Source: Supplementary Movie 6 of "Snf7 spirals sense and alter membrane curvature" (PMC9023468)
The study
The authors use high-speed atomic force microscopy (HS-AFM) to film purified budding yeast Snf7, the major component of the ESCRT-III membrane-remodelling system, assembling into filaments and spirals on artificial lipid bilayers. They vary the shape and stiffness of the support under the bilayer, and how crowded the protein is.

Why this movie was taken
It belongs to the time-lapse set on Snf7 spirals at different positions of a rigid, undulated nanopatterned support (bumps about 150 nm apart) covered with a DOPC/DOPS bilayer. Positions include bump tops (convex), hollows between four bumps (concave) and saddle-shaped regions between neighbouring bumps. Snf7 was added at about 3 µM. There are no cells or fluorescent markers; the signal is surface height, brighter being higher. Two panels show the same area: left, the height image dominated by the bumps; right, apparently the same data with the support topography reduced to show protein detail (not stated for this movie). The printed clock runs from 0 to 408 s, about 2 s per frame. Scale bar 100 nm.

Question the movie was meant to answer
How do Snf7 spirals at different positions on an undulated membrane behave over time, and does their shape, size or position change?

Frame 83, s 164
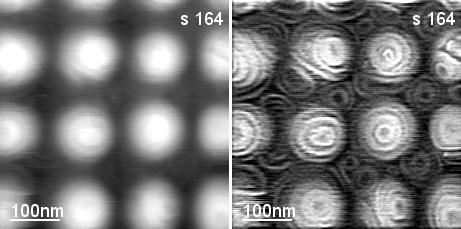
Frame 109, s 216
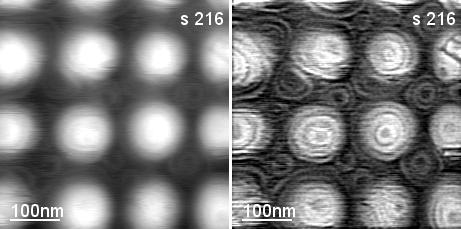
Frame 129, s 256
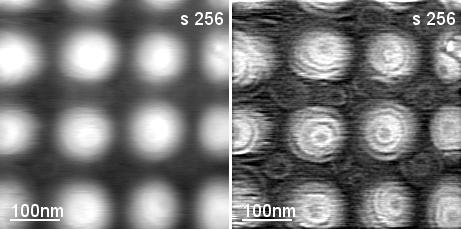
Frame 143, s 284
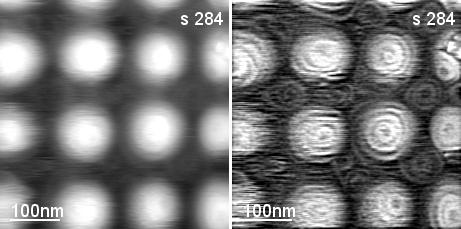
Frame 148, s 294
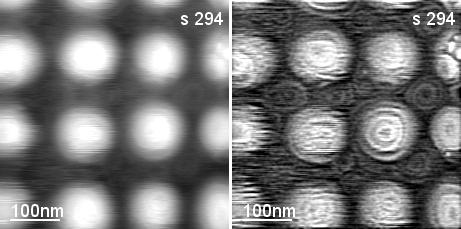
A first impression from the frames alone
A flank-riding spiral drops into its hollow while the bump spiral beside it re-centres. Seen: the D-shaped spiral keeps one straight side on the bump's flank until about 242 s. By 248-250 s it is nearly round, about 20 nm nearer the middle of the hollow and of similar size. The upper bump's core moves about 20 nm toward the summit in two steps, near 216 s and at 240-252 s. Inference: the two spirals were probably jammed against each other and relaxed together, moving as cohesive objects within seconds. The last core step coincides with the hop, but the first precedes it, which hints that the bump spiral yielded first.

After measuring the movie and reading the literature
One protein spiral hops whole into its hollow
On a bumpy artificial membrane, one Snf7 spiral that lay partly on a bump's flank jumped about 20 nm into the neighbouring hollow between two successive 2-second scans without measurably shrinking, while the spiral on the bump shifted at about the same time for reasons this single event cannot settle.

What could not be tested comes first: this is one hop of one flank spiral, no other opened movie has a comparable spiral, and the cause is unknown.

The hop is real. The detail panel averages four frames, so I timed it on the unsmoothed panel. Between raw frames 124 and 125, one 2 s step at about 246-248 s, the D-shaped spiral on the upper bump's flank becomes round and lies about 20 nm deeper in the hollow. Its fitted area is 3,261 nm2 before and 3,307 after. Of four hollow spirals checked, only this one moved as a unit. The bump lattice and distant spirals did not jump with it.

The bump spiral's core also shifts, in two lasting steps of about 10 and 12 nm toward the summit. The second falls at the hop. The first, at 210-220 s, has no matching move of the flank spiral. Whole-patch correlation gives smaller shifts, so the step size depends on the method, and the core wanders later.

The first reader missed a third spiral, stretched along the saddle below. Its upper edge withdrew at frame 96->97 as the flank spiral advanced about 8 nm, before the bump core moved. So the bump spiral did not yield first.

Whether the spirals push each other is not settled. Neighbour changes coincide with the flank spiral's two events more than chance shifts do (p = 0.001), but this leans on a shared boundary, the bump alone does not pass (p = 0.141), and seven distant regions pass as well (p = 0.023). That last result, a streak in frame 125 beside this bump, and slightly raised control change then keep a tip or scanner trigger open. Rows on both sides of the streak already look post-hop, which argues against the streak itself.

The source paper shows this movie in Fig. 4i,j. Its rule, that spirals crossing a curvature inversion end in hollows, fits. Its caption derives both the yellow and cyan hollow spirals from the saddle spiral. The cyan circle lies on the hopped spiral, which was already separate early in the movie. I therefore read cyan as relocated, not remodelled from the saddle spiral; a minor filament contribution is not excluded. Figures 2 and 3 do not show such an event.

What remains new is small: one intact, single-step relocation and a correction to one caption. More flank spirals, at recorded tip force and in sparse and dense layers, would be needed to learn the cause.

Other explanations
1. Tip or scanner disturbance triggered the hop, likelihood about 0.35. For: raw frame 125 has one of only two strongest streaks in f1-140, beside this bump; control change at 124|125 is at the 98th percentile; distant regions co-vary with the flank spiral's two events (p = 0.023). Against: rows on both sides of the streak already look post-hop (noisy bands); the frame 7 streak caused no hop. Force was not recorded; not excluded, and compatible with a mechanically unstable spiral.
2. Curvature relaxation with no neighbour role, about 0.2. For: flank position crosses a curvature inversion; space existed about 55 s before the hop. Against: the first advance coincides with the saddle spiral's withdrawal.
3. Saddle spiral remodelled into the cyan spiral (Fig. 4 caption), below 0.05 as the sole origin. The D spiral was separate early (f18-46) and its area did not rise at the hop. A minor filament contribution is not excluded.
4. Disassembly and regrowth at equal area within one frame, about 0.05.
5. Drift, splice or averaging artefact, below 0.03: fixed lattice, fixed distant spirals, present in unsmoothed data.
Likelihoods 1 and 2 and the preferred cause overlap.

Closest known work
PMC9023468 (source, opened): nearest. Same movie, same final positions, same rule that spirals crossing curvature inversions end in hollows. Left as new: whole-spiral relocation in one step for 1 spiral, and the origin of the cyan spiral. PMC7260177 (opened, passages): CHMP4B spirals by HS-AFM on flat bilayers and curvature preference; nothing on spirals relocating in the passages read. PMC9612822, PMC6806514 (search openings only): filament models, not opened. Chiaruttini 2015 and Mierzwa 2017: recalled from memory as crowding/turnover precedents, not available here, so priority for spiral jamming or hopping is untested.

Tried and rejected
Timing on the right panel (4-frame mean). Core tracking on the left panel (summit saturated). Saddle-bottom change at 108->109 as a partner of the bump's first step, claimed in my first draft: withdrawn, z only 2.1. Concerted movement as a finding: downgraded, distant regions also pass the shift test. Dark-spot tracking of hollow spirals and path-following tracks of the upper-right core: unreliable. Movie 4 template tracking late in the file: correlation falls to 0.1-0.5, no claim. An off-centre small spiral in the next hollow (about 108,96) changed at f43, f112 and f119, with no whole-spiral hop noticed by eye, so being off-centre is not sufficient.

